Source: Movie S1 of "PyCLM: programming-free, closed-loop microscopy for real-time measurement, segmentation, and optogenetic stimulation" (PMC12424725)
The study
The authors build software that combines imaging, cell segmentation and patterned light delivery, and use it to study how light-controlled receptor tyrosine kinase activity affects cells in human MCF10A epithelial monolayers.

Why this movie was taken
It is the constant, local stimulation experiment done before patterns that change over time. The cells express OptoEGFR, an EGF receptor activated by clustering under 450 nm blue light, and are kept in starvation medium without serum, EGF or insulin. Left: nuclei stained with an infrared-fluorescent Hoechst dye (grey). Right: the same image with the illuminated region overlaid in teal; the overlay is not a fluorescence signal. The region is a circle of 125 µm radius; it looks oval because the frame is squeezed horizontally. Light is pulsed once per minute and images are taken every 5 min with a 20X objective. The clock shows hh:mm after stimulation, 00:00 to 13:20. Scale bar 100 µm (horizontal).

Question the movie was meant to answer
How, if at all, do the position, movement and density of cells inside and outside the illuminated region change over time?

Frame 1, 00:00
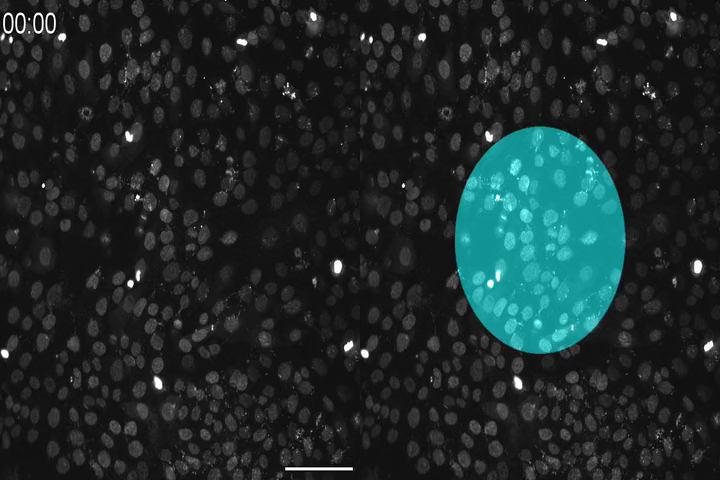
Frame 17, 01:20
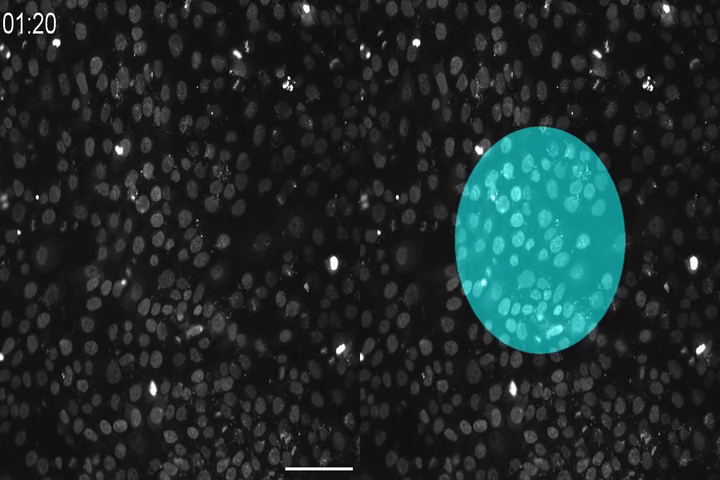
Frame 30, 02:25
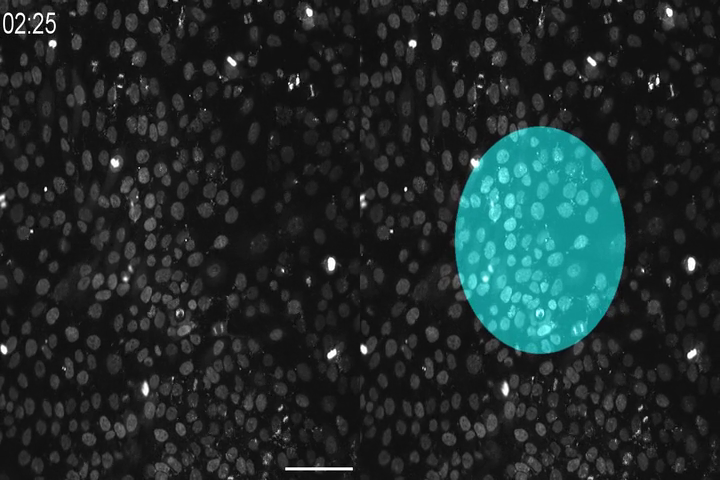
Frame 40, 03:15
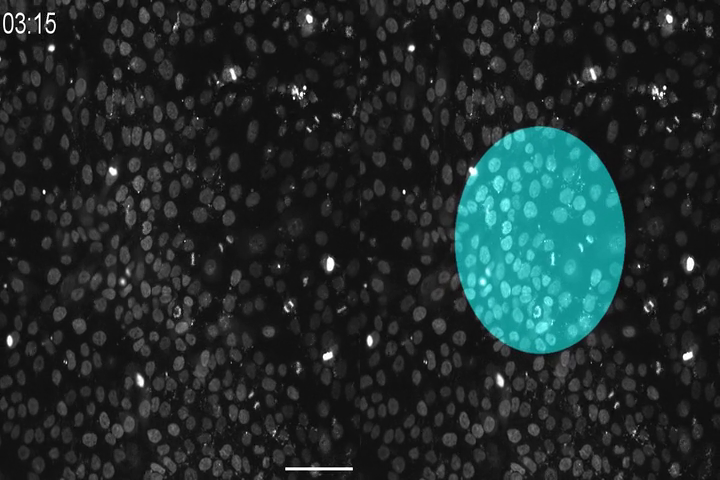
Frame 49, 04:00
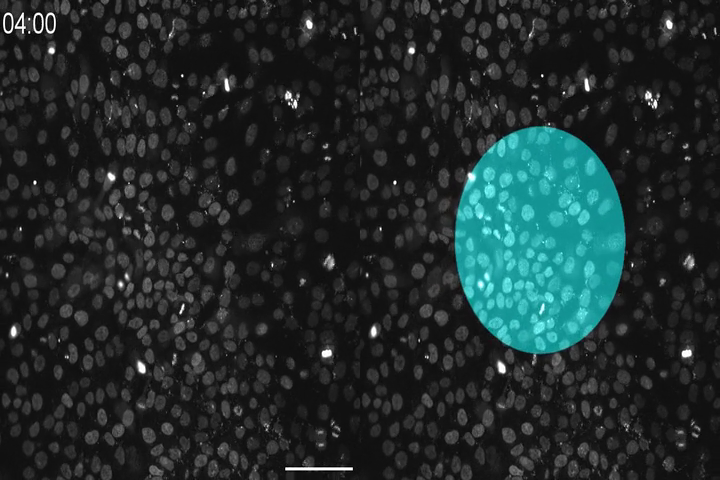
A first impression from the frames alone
Static receptor activation gathers cells into a density peak wider than the light, rather than dispersing them. The frames show starved neighbours closing on the disc from several sides. My counts rise from about 82 to 170 nuclei inside and from about 98 to 182 in the surrounding 65 µm band. Dividing by area gives roughly 1,700 to 3,500 per mm² inside and 1,500 to 2,800 in the band, so the final profile is graded, with no sharp step or depleted ring. Inside crowds first and the band fills later, after the interior plateaus near 10:05. EGFR activity usually promotes motility and spreading, so net gathering is not the obvious outcome. Inference: lit cells contract or become an attractive, compliant sink, and inflow stops when packing pressure balances the pull. Dark and pre-light controls are missing.

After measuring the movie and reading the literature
Cells stream into a steadily lit disc
In one filmed cell sheet, switching on a growth-factor receptor by light in a disc drew unlit neighbours in for about ten hours and roughly doubled the crowding there, a response the authors already report and plot.

Epithelial cells carrying a light-activated EGF receptor were lit in a fixed disc for 13 h. This movie is one disc in one tissue, without pre-light frames, a dark disc or receptor-negative cells, so cause is inferred and mechanism untested.

The first reader said cells gather into a peak wider than the light. They do. Segmented nuclei inside rise from 62 to about 145 by 10 h, and in the surrounding 65 um band from 74 to 162. A second detector gives 82 to 173, matching the reader; finer settings give 1.7-1.9 fold. The centre peaks near 9-10.5 h and the band at 12-13 h. The profile is a graded shoulder with no depleted ring, reaching 65-75 um past the light by the end. 'At least 100-150 um' suits the motion, which reaches the field limit, but is generous for the peak: tissue beyond 190 um densifies only 1.25-1.42 fold, partly field-wide.

The crowding inside is mostly transport. Inflow supplies 19 of 24 nuclei gained by 3 h, 49 of 61 by 6 h and 80 of 82 by 9 h; farther out it falls short (109 of 167 within 225 um), so division probably adds. Drift subtraction changes nothing. Inflow is fastest at the light boundary within 15 min and widens outward over two hours. None of 3 movies with other light patterns shows edge-peaked central inflow, though the vortex movie drifts inward. Against a tidy picture, the left side is weak and reverses late, and strongest convergence is not exactly at the disc centre.

The proposed contraction or compliant sink is not shown. In the first hour the core does not move inward, arguing against simple uniform contraction, but crawling at the boundary and contraction against a sticky substrate would look alike in nuclei. Inflow fades to under about 1 um/h; packing, receptor desensitisation and toxicity are all open. The late fall in interior counts may be nuclei blurred or stacked out of view.

The paper already has the main result. Fig. 2B's caption says constant light drives inward movement 'as previously observed', and Fig. S1A plots radial velocity in three tissues, most inward just outside the edge and still inward at 250 um. The earlier OptoEGFR paper could not be opened. OptoShroom3 pulls neighbours only about 1 um, within an hour. What remains is the density profile, the outward spread and the fading, modest single-tissue additions.

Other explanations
(1) Convergence unrelated to light or present before it. For: no pre-light frames; sheets drift (S4). Against: fastest at the light edge from the first bin and widening, 0 of 3 other-pattern movies, n=3 in the paper. 0.05.
(2) Division. For: mitotic figures; gain exceeds inflow by about 20% inside r<125 at 3-6 h and by 58 nuclei of 167 inside r<225 at 9 h. Against as main cause inside: 80 of 82 supplied by inflow at 9 h. 0.05 as main cause inside; a likely contributor outside. Divisions were not counted.
(3) Drift, focus, segmentation. Drift subtraction changes nothing; detectors agree on direction, not on size. Late blur hides nuclei. 0.02 for the gathering; 0.5 for part of the late fall.
(4) Bulk contraction of lit cells versus edge cells crawling into light. In the first hour r<60 moves +1 to +4 um/h, not inward, while the edge moves in; this argues against uniform linear contraction, but contraction with substrate friction also localises motion at the edge. Nuclei cannot decide. Crawling 0.6, contraction 0.3, diffusible attractant 0.1.
(5) Slowdown from desensitisation, light or dye toxicity or exhaustion, not packing. Not separable. 0.5 together.

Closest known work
NEAREST OPENED: PMC12424725 (the source). Same inward flow and reach, in 3 tissues. Left as new: density profile, outward recruitment front, stopping, each from 1 tissue.
Its ref 18 (earlier OptoEGFR work) was not opened: searches did not return it and a guessed id failed. From memory, a lead only, it reports light densifying tissue interiors, mainly through PI3K rather than contractility, ligands or ERK; if so it covers the density result and argues against contraction.
PMC9474505 (OptoShroom3, MDCK; passages read): neighbours also move toward a lit patch, fastest beside it. Differs: apical constriction, peak at 2 min, gone within about 1 h, about 1.3 um total, versus about 10 h here.
PMC8548211 (EGFR ligands, ERK waves; passages read): EGFR in collective migration; no lit disc or densification in the passages read.

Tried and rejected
LoG at small scales overcounts early nuclei and debris and lowers the rise to 1.7-1.9 fold; watershed with an area filter was preferred. S5 rejected as a dark control. Nuclear area falls 222 to 96 um2 inside and 172 to 140 outside, but stacking and splitting contribute, so compression is not claimed. The late fall in the interior count is not claimed. A sham-disc test within Movie S1 does not single out the true centre, since shifted discs overlap it. Reading mechanism from the velocity profile was rejected as non-discriminating. Divisions and single-cell tracks were not scored.

